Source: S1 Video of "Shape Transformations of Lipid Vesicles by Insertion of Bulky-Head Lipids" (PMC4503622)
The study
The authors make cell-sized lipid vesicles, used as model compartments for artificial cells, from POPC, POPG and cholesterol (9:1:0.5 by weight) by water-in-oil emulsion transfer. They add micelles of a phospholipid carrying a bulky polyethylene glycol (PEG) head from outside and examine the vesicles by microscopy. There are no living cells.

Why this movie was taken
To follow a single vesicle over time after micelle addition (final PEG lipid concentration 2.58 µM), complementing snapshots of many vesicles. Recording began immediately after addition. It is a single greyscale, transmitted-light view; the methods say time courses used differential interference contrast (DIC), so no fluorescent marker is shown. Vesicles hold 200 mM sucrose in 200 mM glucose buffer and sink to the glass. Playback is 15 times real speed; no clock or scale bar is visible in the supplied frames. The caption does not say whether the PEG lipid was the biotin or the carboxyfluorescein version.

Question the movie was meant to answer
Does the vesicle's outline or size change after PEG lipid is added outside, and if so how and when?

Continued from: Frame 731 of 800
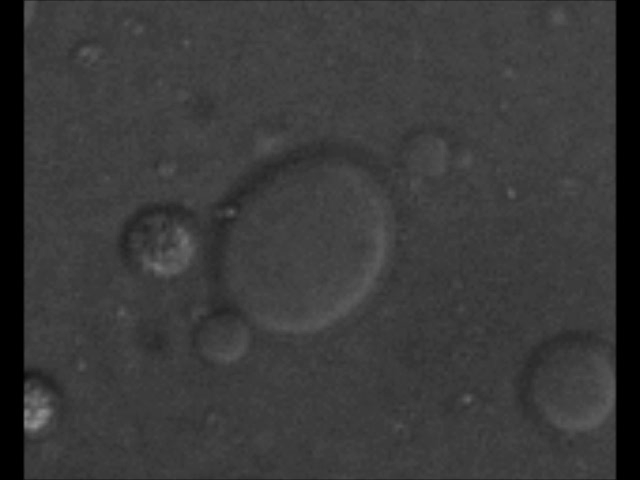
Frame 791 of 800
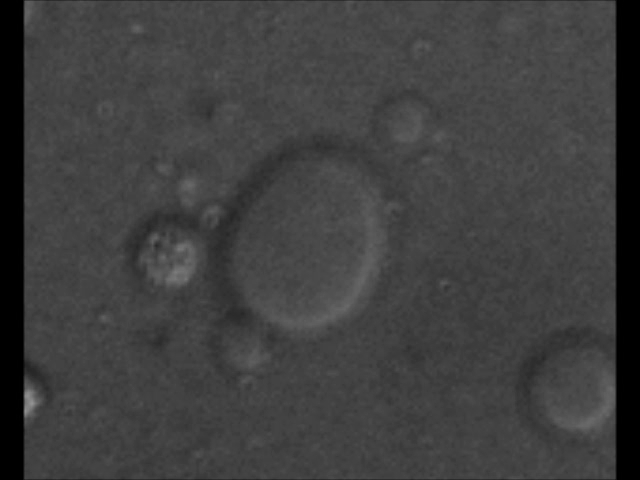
The vesicle keeps its bud: the small sphere neither falls back into the parent nor drifts off, so the new shape outlasts the slack fluctuations that preceded it. The bud shifts first up, then down along the rim toward the parent's lower pole, while its distance from the parent's centre stays nearly constant and loose particles scatter independently. A thin neck sliding in a fluid bilayer would do this, though adhesion after separation could too, and the neck is too fine to resolve. The bud blurs near the end, probably by leaving focus, and shows no clear size change.

The parent still flexes, becoming nearly round and then oval again, so budding probably packed away much of the spare membrane but not all. No second bud forms. Persistence fits an outer-leaflet excess held by PEG heads that cannot readily flip inward, although nothing here measures PEG lipid, and the smooth neighbour stays round in the same bath.

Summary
The vesicle is a fluid bilayer around sugar solution. It bends easily but barely stretches, so lasting departure from a sphere requires spare membrane. PEG lipid leaving micelles should enter the outer leaflet and, because its head cannot readily flip inward, make that leaflet larger than the inner one.

Times are frame numbers, because the real interval is not given; each image is held for ten frames, so changes faster than one step are unresolved. Through frame 241 the vesicle stayed closed and nearly round, apart from an early disturbance at about frame 11. Brief elongations of about 6-8% appeared between frames 241 and 401. Between frames 401 and 421 its projected width jumped by about 14% and it became floppy, swinging from nearly a fifth taller than wide to nearly a fifth wider than tall. By frame 601 it was a capsule nearly twice as long as wide, and it flexed through frame 631. By frame 711 one end had tapered to a pear and a short finger, and by 721 this was a small sphere beside a rounder parent. The bud persisted through frame 791 while the parent kept flexing. This order fits accumulating area followed by curvature-driven budding.

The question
The outline changes clearly: the sphere becomes floppy (frames 401-501), elongates (501-601), and buds outward (631-721), with the bud retained at 791. The movie answers this part clearly for one vesicle.

It answers size only partly. The capsule, if round in cross-section, has about the volume of the sphere before frame 401 and roughly 8% spare area. Large lasting swelling is therefore unlikely, and the wide floppy stage was probably flattened. A volume change of 10-15% could be hidden by focus and by the unseen depth. Timing is known in order, but not in minutes.

Cause is not established. The sequence fits PEG lipid in the outer leaflet, but there is no untreated control, and water loss could also supply slack.

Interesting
1. The vesicle remodelled late, and its onset was abrupt: it widened in the same step in which a body that had moved with its lumen disappeared. Slow insertion may have crossed a shape threshold, or that body may have opened and released membrane. I am confident of the coincidence, not of its cause, since a focus shift could contribute. Confocal stacks with a membrane dye and fluorescent PEG lipid would separate these.

2. Vesicles in the same bath differed. The smooth neighbour looked round whenever enough of it was in view. A much smaller neighbour, probably the body that tumbled as a rod early on, later appeared as a sphere with a tiny sphere at its rim from about frame 601 to at least 741. It may have budded too, or captured a particle. In light-driven budding, initially tense vesicles did not respond while fluctuating ones budded [PMC6096984]. Measuring tension before addition would test whether this decides the outcome.

3. One bud stayed at the parent's rim and slid along it, while the parent remained flexible. A narrow neck could hold it, leaving some spare area behind, but adhesion after fission is possible. I am confident it persists, but unsure whether it is connected. Bleaching a membrane dye in the bud would test lipid continuity, and bleaching a lumen dye would test whether the neck is open.

